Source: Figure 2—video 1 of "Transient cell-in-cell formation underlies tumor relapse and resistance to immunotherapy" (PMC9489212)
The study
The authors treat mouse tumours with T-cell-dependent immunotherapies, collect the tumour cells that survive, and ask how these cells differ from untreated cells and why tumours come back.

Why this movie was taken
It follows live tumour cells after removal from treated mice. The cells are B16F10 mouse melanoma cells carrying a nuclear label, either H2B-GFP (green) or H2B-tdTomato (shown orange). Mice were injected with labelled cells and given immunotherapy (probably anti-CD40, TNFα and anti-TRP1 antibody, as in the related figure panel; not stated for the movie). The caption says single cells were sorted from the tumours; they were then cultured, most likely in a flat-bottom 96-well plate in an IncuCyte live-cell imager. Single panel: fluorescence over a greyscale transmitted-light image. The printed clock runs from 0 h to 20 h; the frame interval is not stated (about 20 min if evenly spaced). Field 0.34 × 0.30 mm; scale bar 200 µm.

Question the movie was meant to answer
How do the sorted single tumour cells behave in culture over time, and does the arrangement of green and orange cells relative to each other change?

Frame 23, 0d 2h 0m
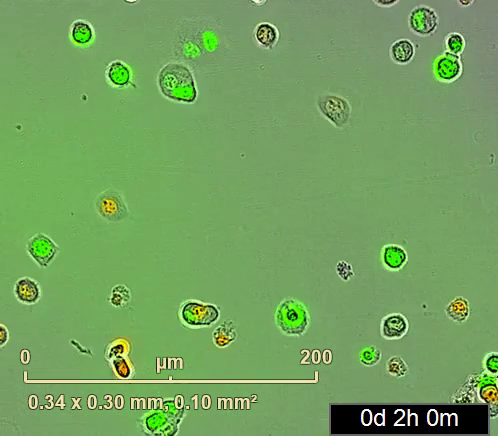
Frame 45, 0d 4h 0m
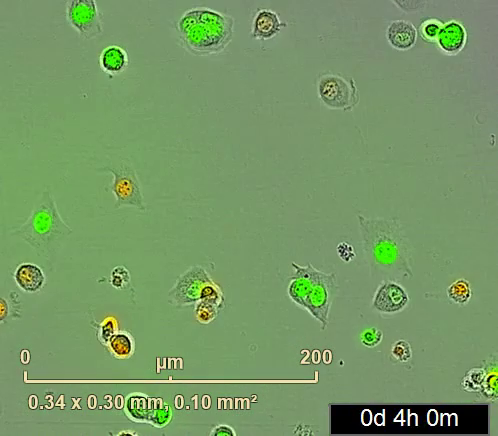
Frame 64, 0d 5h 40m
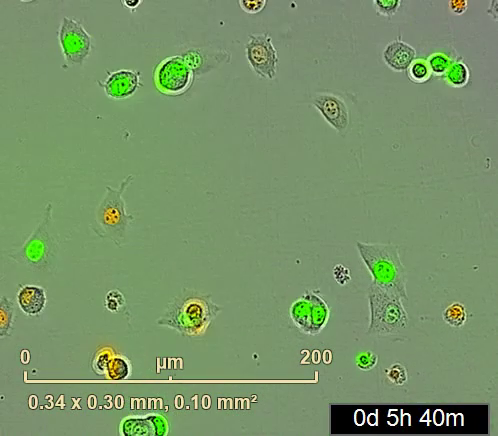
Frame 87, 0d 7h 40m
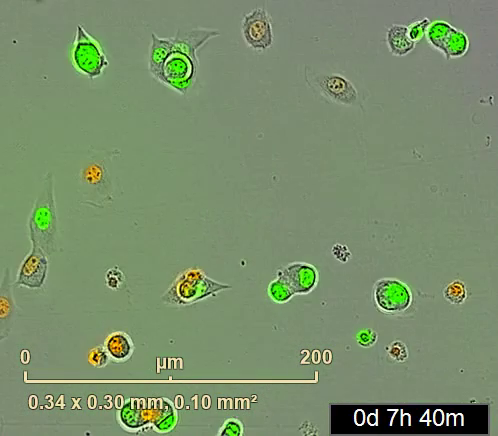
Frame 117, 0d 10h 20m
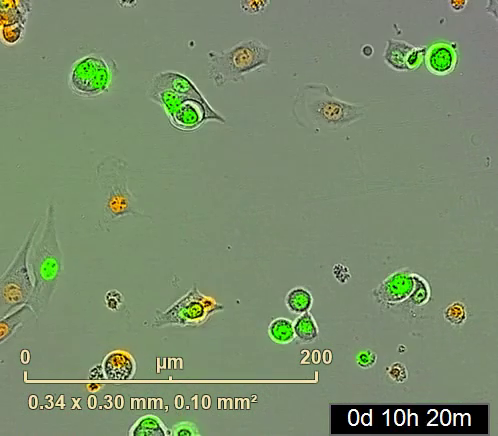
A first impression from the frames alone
Contact seems to make well-spread cells give up adhesion and round together, while lone cells stay spread. Seen: two separately spread GFP cells touch by about 4 h 40 min–5 h, retract from 6 h 20 min and form one round body by about 7 h 20 min. Joined bodies at centre and upper left also round up repeatedly. The two lone tdTomato cells stay flat once spread, to 20 h. Established: neighbouring adherent cells usually keep their substrate adhesions. Inference: partner contact may switch on contractility or shift adhesion from substrate to cell–cell junctions, so joining is active rather than leftover clumping of unattached cells.

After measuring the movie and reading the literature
Some touching melanoma cells round up together
In one movie of melanoma cells taken from treated mouse tumours, three of five groups that met after flattening balled up together within about two hours, but one touching pair stayed flat for about eleven hours, so contact is not shown to be the cause.

What cannot be tested comes first. To say contact makes these cells let go of the dish, one needs rounding rates for lone and touching cells, an untreated B16F10 culture, and inhibitors in this assay. The files contain none of these. Contact as a cause is therefore open, and evidence here counts against it being sufficient.

The event itself is real. The movie has 61 images 20 min apart. In the lower-right pair both GFP cells are spread and touching by 4 h 40, flat to 6 h, retracting from 6 h 20, and one phase-bright body by 7 h-7 h 20. Footprint falls from about 1,900 to 750 um2 and halo rises from 32 to 76. Nucleoli stay visible, arguing against mitosis, although nuclear area dips briefly at 6.3-6.7 h. Because both cells had spread, this is not leftover clumping.

By eye, 3 of 5 groups that met after at least partial spreading rounded within about 2 h. Against that, one GFP/tdTomato pair stayed flat in contact for hours and rounded only about 11 h later, and one group is confounded by a division. Neither of 2 lone tdTomato cells rounded, but both were early spreaders, and the early-rounding groups were all GFP, so colour, adhesion and contact are mixed together.

The other movies are mixed. In Fig 2-video 2 a lone cell rounds to divide and its daughters stay round and joined for about 9 h, while a touching pair stays flat. In Fig 3-video 1 a touching pair is flat for about half the file and rounds with T cells attached. In Fig 6-video 1 cells re-spread while touching.

The likeliest account is an entosis-like joining of weakly adherent cells, with shared, reversible rounding (about 55%); a contact trigger is about 25%; incidental differences in adhesion are the main rival (30%). Contractility and adhesion were not measured and enclosure cannot be resolved.

The paper already reports spontaneous cell-in-cell formation in this movie, and a ROCK and actin requirement for the T-cell-induced form. The nearest paper opened shows an adherent entotic host flattening, rounding and flattening again (PMC5624876). What remains new is narrow: mutual retraction of two already flat melanoma cells, apparently without division, measured in one pair.

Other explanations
1. Differing adhesion between cells, contact incidental (30%): both lone controls are tdTomato and early spreaders, while the three groups that rounded early are all GFP; colour, adhesion and contact are confounded. For: pair C contains an early-spreading GFP cell and stayed flat. Against: pair A was fully flat and both members retracted together.
2. Division (about 5% for A at 6-8 h; a real confound elsewhere): in Fig 2-video 2 a lone orange cell is flat at frame 135, round at 139, cleaving at 143-147, and its daughters stay round and joined to about frame 241, roughly 9 h. So lone cells can round and long rounding need not follow a meeting of separate cells. In A the nuclear area dips at 6.3-6.7 h, but nucleoli remain and no extra nucleus appears until 17 h.
3. Leftover clumping of unattached cells (about 5%): excluded for A, which spread first; weaker exclusion for B and upper centre, only partly spread; possible for the central body, which joined before spreading.
4. Death, focus or display artefact (under 5%): the cells re-spread and divide and neighbours in the same images stay flat and sharp.
5. Ordinary sparse B16F10 behaviour, compatible with the best reading and with rival 1: not excluded, no control movie.

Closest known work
Nearest opened paper: PMC5624876 (passages), entosis in attached A431 and MCF7 cells; the outer cell is flat, then shrinks and rounds, then flattens again. Same: adherent cells and reversible rounding. Differs: rounding follows internalisation, usually ending in inner-cell death, in epithelial lines. What is left as new: in one fully measured melanoma pair, both partners are flat, retract together without division, and both survive and re-spread.
PMC9489212 (source, opened): reports the joining in this movie; does not describe the flat-to-round step in passages read.
PMC5505699 (opened, passages): adherent-cell entosis driven by mitotic rounding; host stays attached. Differs: A rounds apparently in interphase.
PMC5601622 (opened): commentary on starvation-induced entosis through junctions, Rho-kinase and myosin; no rounding time course.
PMC10165398 and PMC10104879 (abstract openings only): interphase rounding after adhesion loss; mitotic cells trade matrix adhesion for cell-cell adhesion.

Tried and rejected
Drift from one debris template was unreliable; three dead bodies together worked better, though match scores before about 3 h are low, so tracks start at 3.3 h. Texture footprint over-estimates area and is noisy for thin lamellae. Rejected as evidence: automatic track B (merged neighbours), gaps in C, upper-right tdTomato after 18 h (mask leak); nuclear areas in B, where nuclei overlap. Dark-spot counts are affected by overlay saturation and used only with the images. No rounding rate or statistic was computed: too few independent cells. My first version called the interpretation partly supported; withdrawn because the controls it needs are absent and counter-cases exist. Literature searches found no contact-triggered rounding in B16F10 among titles and openings returned; five searches cannot show absence.

